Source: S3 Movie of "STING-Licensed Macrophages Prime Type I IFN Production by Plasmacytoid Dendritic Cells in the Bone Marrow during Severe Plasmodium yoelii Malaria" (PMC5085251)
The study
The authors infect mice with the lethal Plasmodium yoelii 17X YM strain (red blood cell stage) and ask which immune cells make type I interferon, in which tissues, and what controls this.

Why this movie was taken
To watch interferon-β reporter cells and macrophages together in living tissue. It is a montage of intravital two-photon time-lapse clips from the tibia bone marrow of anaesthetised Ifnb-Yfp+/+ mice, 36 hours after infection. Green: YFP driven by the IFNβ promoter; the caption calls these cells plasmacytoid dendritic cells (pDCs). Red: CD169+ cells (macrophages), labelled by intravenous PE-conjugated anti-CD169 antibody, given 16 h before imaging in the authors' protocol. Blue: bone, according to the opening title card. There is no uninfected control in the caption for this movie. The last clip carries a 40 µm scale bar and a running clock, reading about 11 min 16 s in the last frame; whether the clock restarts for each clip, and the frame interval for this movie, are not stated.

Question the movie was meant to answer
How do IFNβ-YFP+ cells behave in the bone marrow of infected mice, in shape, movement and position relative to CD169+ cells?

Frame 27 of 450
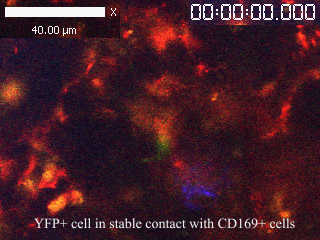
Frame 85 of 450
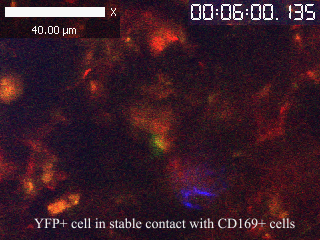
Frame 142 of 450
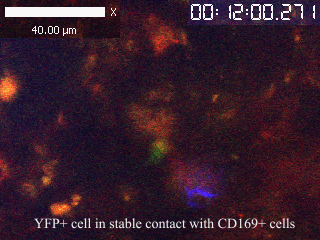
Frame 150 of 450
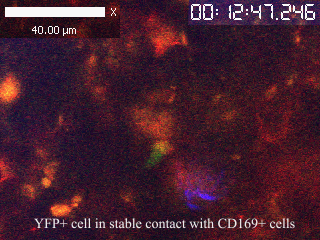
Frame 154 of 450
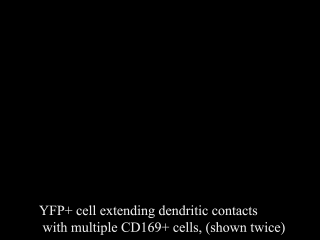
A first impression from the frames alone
One pDC probably goes from long arrest at a macrophage tip to disappearance from that site. Frames show the same wedge-shaped CD169+ structure, bone fragment, paired bright bodies and dark area in both clips, with an IFNβ-YFP+ cell at the same tip. It stays through 12:47 in the first clip. In the last clip it is missing from about 4:20 to 11:16. Inference: this is one cell, so the montage follows three cells, and arrest at a macrophage can end. If macrophages license pDC exit in this infection, this would be the hand-off stage seen in a single cell. The gap between clips and the exit route are unknown.

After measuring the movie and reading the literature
Same marrow interferon cell: parked, then gone
Two clips presented as separate examples show the same spot in an infected mouse's bone marrow, and probably one interferon-making cell: it stays beside a macrophage for about 13 minutes, then in the other, probably later, clip it fades from view over about 4 minutes for a reason the movie cannot show.

The first and last clips of this montage show the same patch of marrow. Red-channel registration gives 0.69, against 0.44 for the best wrong placement and at most 0.48 for other clips and movies; green and blue are less specific. They are separate recordings with different frame intervals. The last clip is probably the later one: red labelling that bleaches through the first clip is already faint in the last. Blue agrees weakly and green is silent.

In the first clip a YFP+ cell sits beside the macrophage tip at 13 of 13 sampled points over 12.5 minutes and is still there at 12:47. In the last clip a YFP+ cell at the same site shrinks from 76 to 6 um2 by 260 s and is not seen again by 676 s. The observation is confirmed for one field and one site. The loss takes about four minutes. Its far end goes first, while the near edge stays about 3 um from the tip, so movement onto the macrophage, which I first inferred, is not shown.

That it is one cell is likely but untested, because the gap is unknown. That arrest ended by exit is weaker still. Against it: no vessel is labelled; the field changed during the same minutes; the cell's area tracks bone haze (r = 0.62) and a nearby spot (r = 0.71); 4 of 37 red objects also nearly vanished; and in S2 an infected pDC disappears and comes back. For it: the adjoining macrophage and paired body hardly changed, the cell is the only one of 26 green objects to lose all contrast, and the authors, who had the stack, wrote 'presumably by intravasation'. Uptake by the macrophage is possible, although the tip gained no green relative to red.

The source paper proposes emigration from flow data; Figs 3, 6, 7, 8, S3 and S6 and both tables do not link the clips. The licensing idea was developed by the same group in PMC9648966, where STING in CD169+ macrophages is needed for pDC egress, inferred from populations. The movie tests no licensing. What is left is one probable single-cell illustration of a known model, and the note that four clips cover three fields and probably three cells. Raw stacks, timestamps and a vessel dye would decide the route.

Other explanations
1. FOCUS OR DEPTH DRIFT as main cause, about 30%. For: in 0-260 s the field's correlation to its start falls 0.99 to 0.88, bone haze 71 to 50, small spot 136 to 67; cell area correlates with both (0.62, 0.71); 4 of 37 red objects also fade; far-end-first loss fits a tilted cell leaving the plane; in clip 3 the green cell shrinks 188 to about 50 px, late on while blue rises. Against: wedge and paired body nearly constant; spot partly recovers (113 at 390 s) without the cell; only green object of 26 at zero.

2. DEATH OR UPTAKE BY THE MACROPHAGE, about 15%. For: last remnant lies beside the tip; tip brightens at 286 s (red 111 to 151). Against: tip green/red falls, 0.47-0.55 to 0.41-0.46. YFP quenching after uptake is not excluded.

3. BLEACHING OR REPORTER LOSS, about 5%. Against: green held 12.8 min in clip 1; other green objects keep a median 75%.

4. TWO DIFFERENT CELLS AT ONE SITE, about 20% (independent of cause). The gap is unknown; the lobe is larger in the last clip (76 against 42 um2), though display scaling differs.

5. LAST CLIP RECORDED FIRST, about 10% (independent of cause). Green gives no order.

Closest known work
PMC9648966 (eLife 2022, same group; opened) is the nearest. Same: CD169+ macrophages and TLR7 control pDC arrest; STING in CD169+ macrophages is needed for interferon production and for pDC egress (model step 4). Differs: in the passages read, egress is inferred from pDC numbers and cluster size, not by following one YFP+ cell. Its videos could not be viewed.

PMC5085251 (source; opened): reports arrest, proposes emigration, titles the last clip 'presumably by intravasation'. Differs: does not link the clips.

PMC13336407 (Slc44a2 and pDC egress; not opened): by title, interferon feedback on pDC egress.

PMC11254756 (pDCs and megakaryocytes, intravital marrow; not opened): different partner cell.

Left as new: only the link between two clips, i.e. one probable single-cell arrest-then-loss.

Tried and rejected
My earlier reading, that the cell drew back onto the macrophage: dropped, because the near edge stays at about 3 um and green near the tip does not rise; the 3.3 um centroid shift is explained by far-end-first loss, whether retraction or fading. Green-minus-red regression mixed the cell with the yellow tip body; replaced by late-image subtraction and a green/red rule. Focus return by the end: not found (similarity falls to 0.75), so absence at the end does not exclude drift. YFP transfer to the tip body: not found. Order from the green channel: no signal.

